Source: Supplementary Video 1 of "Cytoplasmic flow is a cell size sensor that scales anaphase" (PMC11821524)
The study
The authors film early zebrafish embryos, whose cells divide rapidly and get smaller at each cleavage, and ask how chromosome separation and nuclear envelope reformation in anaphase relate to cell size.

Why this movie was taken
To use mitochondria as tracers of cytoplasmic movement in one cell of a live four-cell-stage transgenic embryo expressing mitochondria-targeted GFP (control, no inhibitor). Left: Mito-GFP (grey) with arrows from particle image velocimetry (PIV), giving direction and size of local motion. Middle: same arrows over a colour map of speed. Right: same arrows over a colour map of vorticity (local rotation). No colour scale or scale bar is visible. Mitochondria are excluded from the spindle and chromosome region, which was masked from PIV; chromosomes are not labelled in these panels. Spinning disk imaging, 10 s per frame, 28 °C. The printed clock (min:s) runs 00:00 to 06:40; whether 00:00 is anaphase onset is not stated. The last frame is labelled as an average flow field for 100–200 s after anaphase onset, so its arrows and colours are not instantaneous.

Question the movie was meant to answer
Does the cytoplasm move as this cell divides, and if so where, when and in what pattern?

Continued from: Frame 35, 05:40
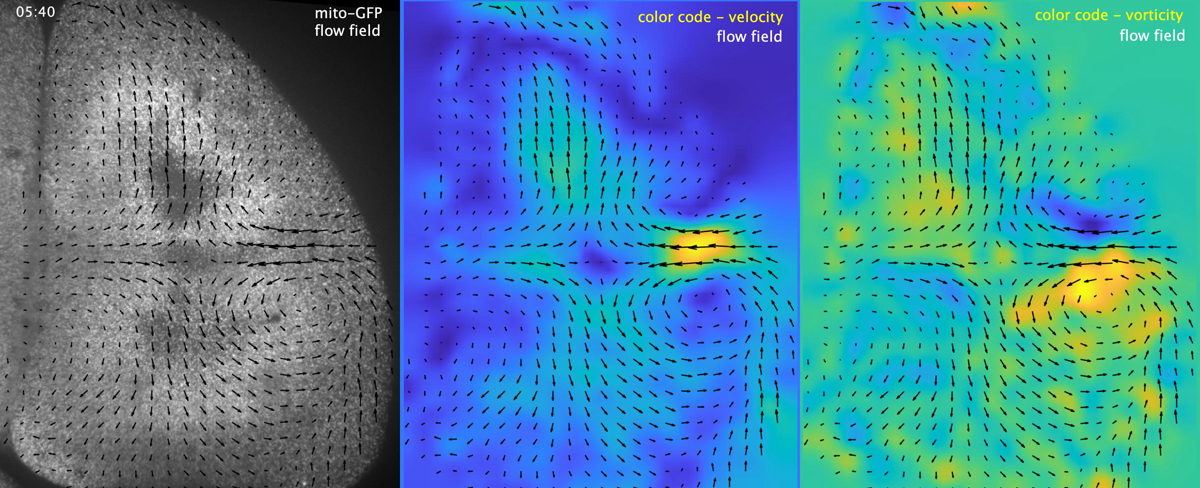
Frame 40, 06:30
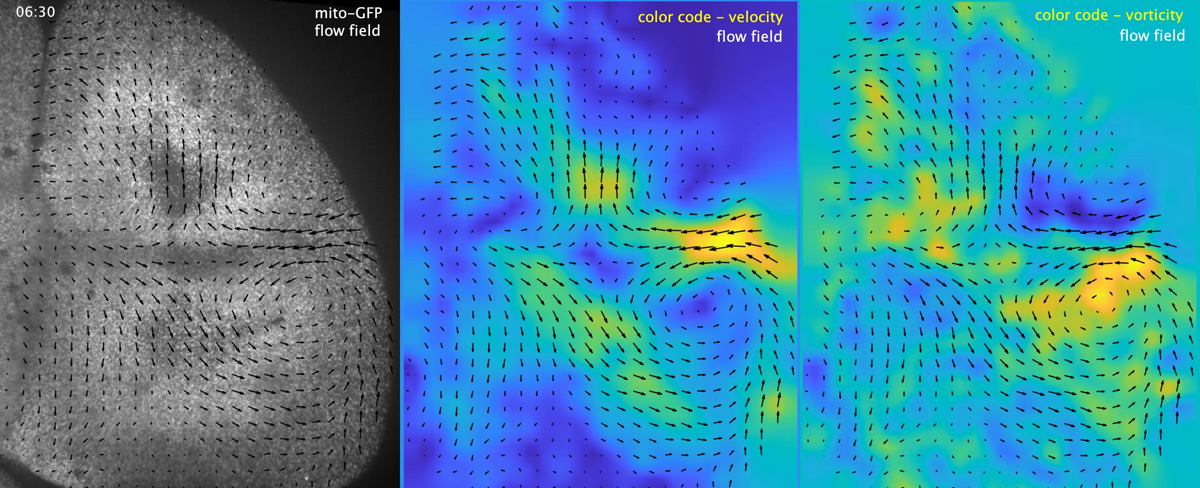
The cytoplasm still circulates, and its outer-facing inflow now runs fast from near the cell's edge almost to the spindle equator. The edge current from the broad-end half picks up around 06:00 and then eases while the inflow stays strong, so the supply pulses; the outer corner continues to draw in. The opposite vorticities flanking the inflow stretch toward the edge with it.

Inflow from the neighbour-facing side has become lopsided, turning into a diagonal outflow through the broad-end half. Ahead of the narrow end, outflow is only about half its peak; the faster patch over the mitochondria-poor lobe may reflect movement of the lobe or poor tracking.

The mitochondria-poor band has become the clearest structure in the cell, widening and darkening across the equator from the neighbour contact through the gap between the lobes and out along the inflow. It probably marks the boundary between the two asters: in zebrafish, asters divide the cytoplasm into mitochondria-rich compartments before the membrane ingresses (PMC12979205), and in frog egg extract this midplane clears of organelles (PMC13640693). The long inflow beside it fits cortical, furrow-related or bulk actomyosin forces joining the asters. The outer edge is not indented; the contact is blurred where the band meets it, so an early furrow there cannot be excluded.

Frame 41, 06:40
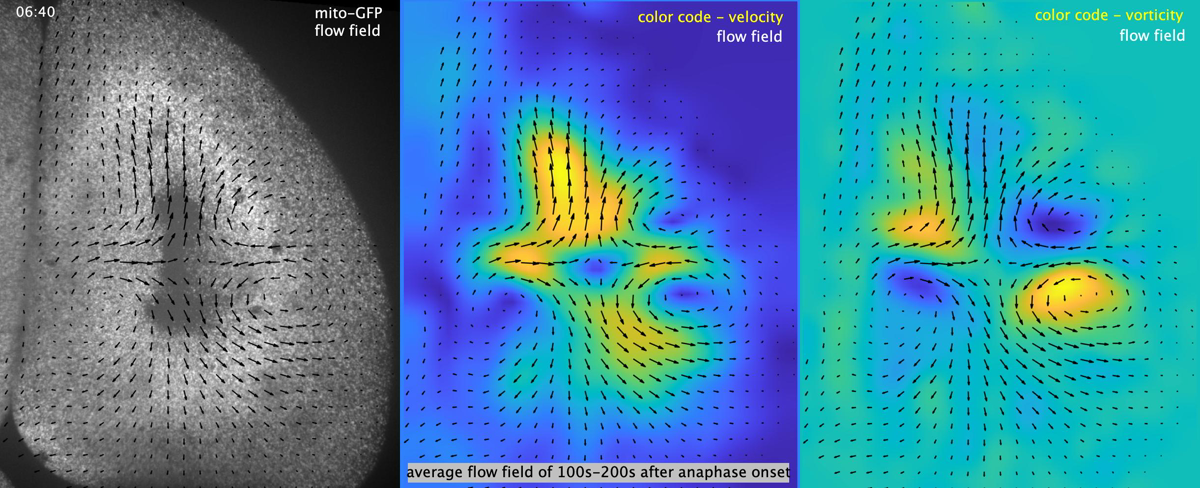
The cytoplasm has not suddenly reorganised: this frame averages 100–200 s after anaphase onset, and the mitochondria image is the one from 03:10, with the lobes still joined. What survives averaging is sustained flow: inflow from both sides of the equator, a slow point where it meets, outflow along the axis, and four alternating vorticities. The outer-facing loops close, the neighbour-facing ones stay open, and narrow-end outflow is strongest.

The averaged arrows best match the flow from about 03:10–03:20 to 05:00. If the 03:10 image marks the start of the window, anaphase onset was near 01:30, just when divergence along the spindle axis began and the zone started to lengthen. Clock zero is therefore probably late metaphase, and the closed circulation arose about 1.5 min after onset.

In this window, inflow is fast beside the spindle and fades before the outer edge, which favours an internal source such as growing, separating asters. The edge-fed inflow began only about 3 min after onset, late in the window, so averaging dilutes it; it is probably a later phase, perhaps furrow-related. Cytoplasm filling the gap while leaving along the axis could help chromosome masses separate in so large a cell, but this movie alone cannot show whether flow drives separation or results from it.

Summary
The large blastomere reorganises its cytoplasm as the spindle divides, with mitochondria tracing the motion. From 00:00 to 01:20 they mostly jostle around a mitochondria-free spindle zone, while a one-sided drift along the neighbour contact, shared by the neighbour, builds to a peak near 02:20 and is almost gone by 04:00. From 01:30 cytoplasm moves outward along the spindle axis and the zone lengthens. By 03:00 a return flow reaches the equator, and by 03:30–04:10 the pattern is near-quadrupolar: inward at the equator, outward toward both ends. The zone pinches into two lobes, so anaphase is probable. From 04:30 inflow comes increasingly from the outer edge and pulses through 06:30, although lobe separation slows to less than half its earlier rate. A mitochondria-poor band appears at the equator from about 04:40 and darkens to the end. No clear furrow appears.

Growing, separating asters could drive the first phase: in this study's movie of a cell without DNA or spindle, similar equatorial inflow develops between asters. Cortical, furrow-related or bulk actomyosin forces could be added later; none is labelled or perturbed here. In frog egg extract, myosin-II contractility drives cytoplasm away from the midplane, and medaka embryos show the same inward and outward flows (PMC13640693). Fluid replacing what leaves along the axis could help chromosome masses separate, but that remains a guess.

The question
Yes: the cytoplasm moves in an organised pattern as the cell divides. The movie answers where and in what pattern clearly for this one cell and plane, and when to within roughly 10–20 s by inference. At 00:00 and 01:10 no circulation surrounds the spindle. At 03:30 streams converge on the equator, meet at a slow point and leave along the axis, flanked by four alternating vorticities. The 06:40 average for 100–200 s after anaphase onset confirms this pattern, with loops closing only on the outer-facing side. Its image is from 03:10 and its arrows match about 03:10–05:00, placing onset near 01:30, when axial divergence began; the chromosomes themselves are not seen. At 05:10 flow persists but is lopsided. The movie cannot establish the cause or function of the flow.

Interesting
First, the equatorial inflow shifts from near the spindle (03:30) to the outer edge (05:10), suggesting a second driver, perhaps cortical contraction. Confidence in the shift is high, because the cell outline beside the inflow stays fixed and drift is excluded; in the driver it is low. The broad-end outer corner bulges by about 7% of the cell's width until about 05:00, then draws in as the edge current runs, so shape change probably contributes. Imaging microtubules and myosin in three dimensions, then acutely inhibiting each, would test it.

Second, circulation is asymmetric: loops close toward the free surface but stay open toward the neighbour. The contact may restrict or redirect flow, since both cells slide together there until about 03:40, or the return may leave this plane. Confidence is high for the asymmetry in this plane, low for its cause. Volumetric PIV in cells with different contacts, or in isolated blastomeres, would help.

Third, the mitochondria-poor band forms along the converging inflow more than a minute before the end, with no furrow visible. It probably marks the boundary between asters, which in zebrafish partitions mitochondria-rich cytoplasm before the membrane ingresses (PMC12979205). Confidence is high for the band, moderate for its identity, low for its role in sharing out mitochondria. Microtubule and mitochondria imaging through cytokinesis, with local aster disruption and measurement of daughter mitochondrial content, would test this.

